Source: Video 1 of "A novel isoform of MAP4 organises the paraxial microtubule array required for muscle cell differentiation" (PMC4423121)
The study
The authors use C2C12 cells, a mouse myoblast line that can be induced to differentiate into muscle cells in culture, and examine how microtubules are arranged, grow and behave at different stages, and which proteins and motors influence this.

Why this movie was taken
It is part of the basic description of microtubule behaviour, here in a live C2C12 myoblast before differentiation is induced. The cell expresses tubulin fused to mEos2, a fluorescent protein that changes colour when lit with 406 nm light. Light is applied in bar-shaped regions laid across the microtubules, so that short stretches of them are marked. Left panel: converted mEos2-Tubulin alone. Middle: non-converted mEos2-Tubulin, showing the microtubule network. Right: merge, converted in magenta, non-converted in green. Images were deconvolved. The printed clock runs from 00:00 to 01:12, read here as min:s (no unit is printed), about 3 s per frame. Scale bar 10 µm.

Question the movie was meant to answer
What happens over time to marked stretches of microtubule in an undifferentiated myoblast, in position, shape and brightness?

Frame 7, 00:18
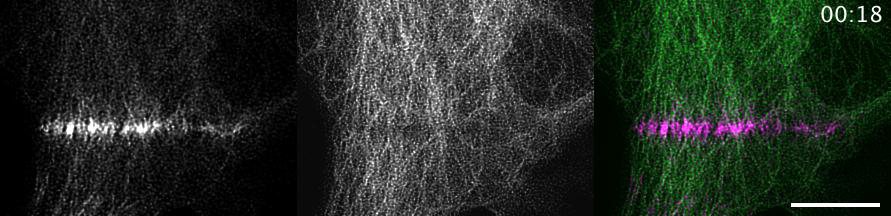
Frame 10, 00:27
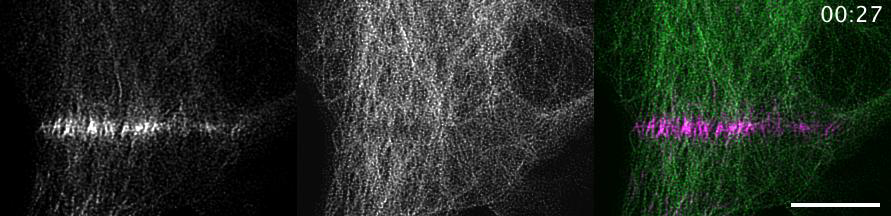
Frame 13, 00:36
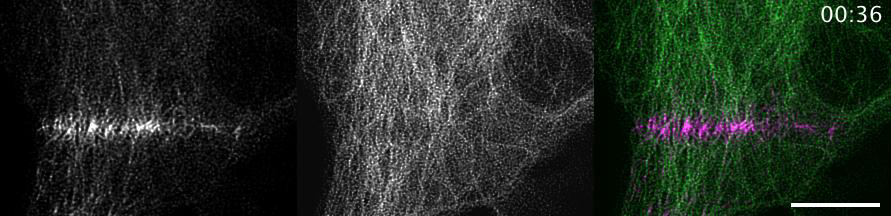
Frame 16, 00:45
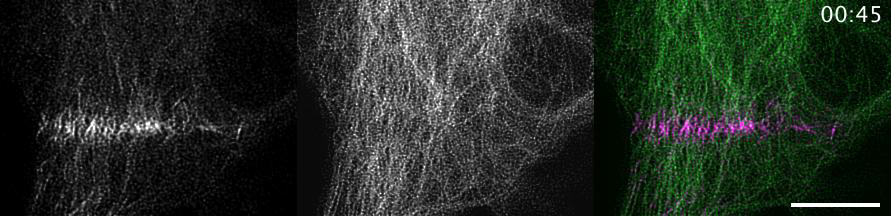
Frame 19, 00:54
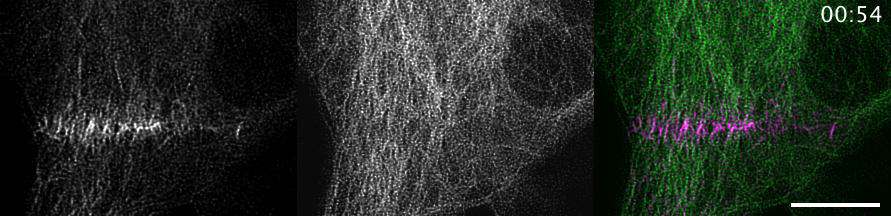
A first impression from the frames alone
A few marked microtubules leave a mostly stationary array one at a time, in short bursts, all on the same side. Seen: a first converted streak projects by 00:18, separates and moves 2-3 µm by 00:27, then parks. A second separates near the outer edge by 00:54, and a third, fainter one leaves the mesh around 00:51-00:54. Neighbouring clusters keep their level throughout. Inference: single polymers are probably slid independently, because their near ends also leave the bar, which growth with converted dimers does not explain. The shared direction could mean biased polarity or a local anchoring difference, but three events can agree by chance, and the third is close to background.

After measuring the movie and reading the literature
Single marked microtubules slide away from the array
In one unspecialised muscle precursor cell, two light-marked pieces of microtubule slid lengthwise out of a stripe that mostly stayed put, which is the sliding the paper itself reports; the claim that all pieces leave on the same side does not hold up.

The same-side claim comes first because it fails. The first reader named three pieces leaving a converted bar, all upward. In the same cell I find three converted movements below the bar: a streak in frames 10-13, a diagonal under the mesh in frames 11-20 and a loop at the left edge in frames 12-14. They are less cleanly separated and may include earlier-converted material. Signal gain and a strict band count favour the upper side, but that side is already brighter in the first converted frame, and a noise-adjusted count shows no upward excess (insensitive here). Tests that would settle it, a polarity marker and many bars, cannot be run on these files.

What survives is 2 of 3 named departures. The first piece emerges in frame 7; by frame 9 its near end has left the bar by at least 2.5 µm, about 0.4 µm/s, and it then barely moves for half a minute before creeping on. The second lengthens slowly, then between frames 18 and 20 its near end moves 3.6 µm, 2.5 µm of that in one interval, before halting and kinking. A residual line stays behind, so a second filament there is not excluded. The third is an ambiguous streak in a mesh that buckles and loops. Drift never exceeds 0.9 pixel. Near ends leaving the bar argue against growth from converted dimers. Lengthwise sliding is therefore the best reading; motor, polarity and single-polymer identity are untested in this movie.

Two of five other movies show frequent departures: Video 2, undifferentiated, where one bar loses pieces to both sides and others lean to one, and Video 11, without oMAP4, where one piece leaves and parks. The dynein-depleted, kinesin-depleted and differentiated control cells, one each, show few.

The paper reports this. It cites Video 1 for highly motile microtubules, marks departures with arrows in Figure 1E, plots frequency and velocity in 1G,H, and shows dependence on dynein and Kif5b. Methods score fragments moving over 0.5 µm, in events averaging 15-20 s. Figure 4 does the same for oMAP4. Sidedness is not scored in what I read. In LLC-PK1 cells, PMC4790857 measured mainly plus-end directed motion towards temporary pinning points, so even a true bias would have precedent.

Verdict: ordinary, already-reported sliding. Nothing new is established.

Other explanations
1. Growth from converted dimers: would leave the near end in the bar. Against: near ends leave. It may contribute to event 2's slow lengthening. About 5% as main cause.
2. Another converted filament coming into focus or a second filament: for, a faint line near event 1's later path in frame 5 and a residual line at rows 84-102 after event 2 detaches; against, continuous motion through frames 7-9 and 18-20. About 5% event 1, 15% event 2, 50% event 3. No z-stack exists to exclude it.
3. Drift: excluded.
4. Real directional bias (polarity, anchoring): about 10-15%. For: raw gain, band count, one-sided bars A and C in Video 2 and Video 11. Against: 3 down-side movements here, bidirectional Video 2 bar B, equality after noise adjustment. The needed tests (polarity marker, many bars) cannot be run on these files.
5. Haze and unequal density making one side look busier: supported by the brighter up side in the first frame and by threshold dependence.

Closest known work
PMC4423121 (source; passages and figures opened): same experiment, same phenomenon, quantified. Left over: only sidedness, which is not established here.
PMC4790857, Transient Pinning and Pulling (passages opened): nearest other paper. Bleach-marked microtubules in LLC-PK1 cells move lengthwise, mainly plus-end directed, towards transient pinning points; the bias depends on dynein. Differs: cell type, and polarity was measured.
PMC4739764 (opening only): kinesin-1 and dynein in Drosophila neurons.
PMC4736040 (opening only): Khc and microtubule sliding in Drosophila bristles.
Nothing is left as an established new result.

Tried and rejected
Drift registration: too small to explain the moves. Flank profiles: up-side gain, but unequal baseline. Oriented-line detection: finds event 1, and also down-side rises. Per-bar side scores: leanings by single bars; the two methods disagree for the main movie; bright puncta and bar edges contaminate some starting values. Path tracking of event 2 with a shifted control: confirms detachment, and corrects my first by-eye estimate of nearly 4 µm in one interval to 2.5 µm in one and 3.6 µm in two. Three directional searches: no paper scoring sidedness in myoblasts found.

